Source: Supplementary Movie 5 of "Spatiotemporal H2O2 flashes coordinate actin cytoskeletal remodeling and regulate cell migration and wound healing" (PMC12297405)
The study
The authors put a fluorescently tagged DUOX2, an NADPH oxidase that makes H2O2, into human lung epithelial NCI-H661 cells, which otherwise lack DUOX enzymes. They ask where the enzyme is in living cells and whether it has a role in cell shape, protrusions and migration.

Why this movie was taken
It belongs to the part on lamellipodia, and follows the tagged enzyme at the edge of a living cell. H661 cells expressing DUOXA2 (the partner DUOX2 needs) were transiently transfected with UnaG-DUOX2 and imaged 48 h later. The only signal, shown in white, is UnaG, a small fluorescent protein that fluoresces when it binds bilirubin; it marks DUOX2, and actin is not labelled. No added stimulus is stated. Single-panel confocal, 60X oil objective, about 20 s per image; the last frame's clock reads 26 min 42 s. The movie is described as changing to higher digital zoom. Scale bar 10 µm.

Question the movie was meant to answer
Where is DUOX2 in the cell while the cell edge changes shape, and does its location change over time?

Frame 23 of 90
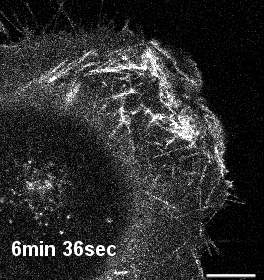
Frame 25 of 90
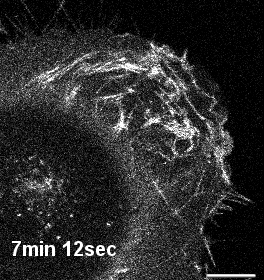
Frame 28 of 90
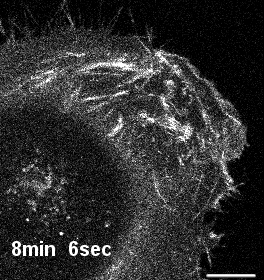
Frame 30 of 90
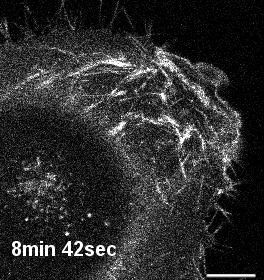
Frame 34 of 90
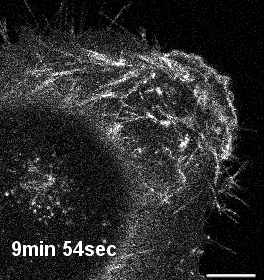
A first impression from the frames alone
Possible single large dorsal-ruffle-like event: a DUOX2-outlined territory collapses to a node, is drawn inward and sheds pieces. Seen: at about 6.5-10 min the cord, upper strands and inner scalloped arc outline dim areas several µm wide. At 12.5-13.5 min the strands compact into dense patches and a node. By 14.4 min these form a star and spike, by 17-18 min a radial cable, and near 18 min 54 s a compact body lies inward of the cable. The notes treat the steps mostly separately. Established: circular dorsal ruffles in other cells last minutes, contract inward, and can gather and internalise surface receptors through tubules and macropinosomes. Inference: the sequence could be one such event gathering surface DUOX2, which would explain the selective loss at the edge. No complete large circle is seen, so this is a hypothesis.

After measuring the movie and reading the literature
Edge folds carrying DUOX2 sweep inward, not ring
In one lung-derived cell, when one corner stops pushing outward, bright strands carrying the enzyme DUOX2 move back from the edge to the thick cell body and fade, and a few appear across its border, but they do not close like one large ring.

What cannot be tested comes first. There is one cell, one event and one optical plane, with no actin, membrane or fluid label. Height, cause and uptake are therefore inferred.

The cell pushes out a corner and then stops. The first reader proposed that a large territory outlined by DUOX2 collapses like a circular dorsal ruffle and gathers the enzyme. The stages are there: bounded dim areas at frames 22-34, patches by 42-46, a star by 47-52, a cable by 58-63 and a small body at 64. The node moves inward at 1.5 µm/min. The edge dims by more than half while the rest of the cell does not, so this is not bleaching.

The closing ring is not supported. The territory expands at frames 23-33, then mostly moves inward as a whole; at 51-58 there is weak shortening along the radius without clear sideways closure, and 59-66 is unresolved. The fit recovers imposed contraction, but could miss small local rings. The outer side starts at the cell edge, whereas published rings reverse short of it. Nor is enzyme gathered: structured signal falls from 150 to 60 and the node dims.

The simpler account is that edge ruffles are carried rearward and fade, as ruffles are known to do. In a second cell (Movie 1), inward steps outnumber outward ones at least two to one in 5 of 12 directions, more weakly in 6, and the reverse in 1; one ruffle followed there becomes a cluster with ring-shaped vesicles near the cell-body border. No star or cable appears. Fixed cells in Supplementary Fig. 4 show similar tufts of DUOX2 with actin. Against the account, outer patches move outward on balance at frames 21-30.

One detail may be worth keeping. Strands appear in the dark disc beside this corner in 16 of 19 frames at 48-66, in 0 of 27 before, and in 3 of 19 in a control sector. Because the cell-body border moved outward, I tightened the limits: 14 of 19 and 8 of 19 remain, with 0 of 27 before, but only 2 of 19 at the strictest setting, against 1 of 19 in the control. They could be tubules, as in macrophages, or folds lying over the cell body.

The paper already says DUOX2 is internalised once extension ceases, and shows it on circular dorsal ruffles in fixed cells. Its stills of this cell stop at 12 minutes. What is left is the route taken in one cell, a modest addition. A 3D movie with a fluid dye would decide.

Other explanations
(a) One large circular dorsal ruffle closing and internalising surface DUOX2: about 10%. For: DUOX2 is on EGF-induced circular dorsal ruffles in this line, one star-like in outline; ends in a compact node; weak radial shortening at 51-58. Against: no complete circle, expansion at 23-33, outer side starting at the cell edge whereas classic rings reverse short of it, no gain of signal at the node. Small local cups inside the ruffled zone are not excluded. (b) Ventral strands, such as retraction fibres, dragged inward: about 13%. For: straight, thin, radial. Against: long inward travel and strands inside the disc; one plane cannot decide. (c) Endosomal tubules moving along microtubules, as Rab10 tubules do in macrophages: about 10%. For: strands in the disc. Against: mostly slow, shared drift. (d) Bleaching, focus change or splicing: under 2%.

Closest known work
Source PMC12297405 (passages opened): same cell; internalisation after extension and DUOX2 on circular dorsal ruffles stated; the path taken is not described in passages read. Nearest other: PMC11507850 (passages opened), review: edge ruffles move centripetally to the cell body and fade, same motion; not DUOX2; it cites EGFR uptake by circular dorsal ruffles (Orth 2006, not opened). PMC5481797 (passages opened): circular dorsal ruffles expand, reverse short of the edge, contract, form macropinosomes; here no such closure. PMC8355319 (passages opened): macropinosomes mostly form by ruffle collisions, in macrophages. PMC8203412 (passages opened): unclosed cups become Rab10 tubules moving centripetally; macrophages, no NADPH oxidase. PMC9264614, PMC4289068, PMC8042924: listings only. Left as new: in one cell, DUOX2-bearing edge strands traced inward to the cell-body border, with strands across it in 16 of 19 frames; no match in eight searches.

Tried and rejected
Splice, repeat and bleaching checks found nothing. Node track before frame 47 dropped: the tracker jumped between structures. Spots near (55,155) belong to the perinuclear cluster; narrower sector, earlier baseline, control sector and nine radius/threshold settings used instead. Movie 1 cluster track approximate, direction only; each image repeated about 3 times and the view jumps at unique image 29, so steps across it were excluded; its speeds are not quoted because my bar search hit the clock text. The 120-degree Movie 1 strip runs over the clock text and is uninformative. Movies 2, 3, 9 cannot test the sequence. Checks: no matching paper.

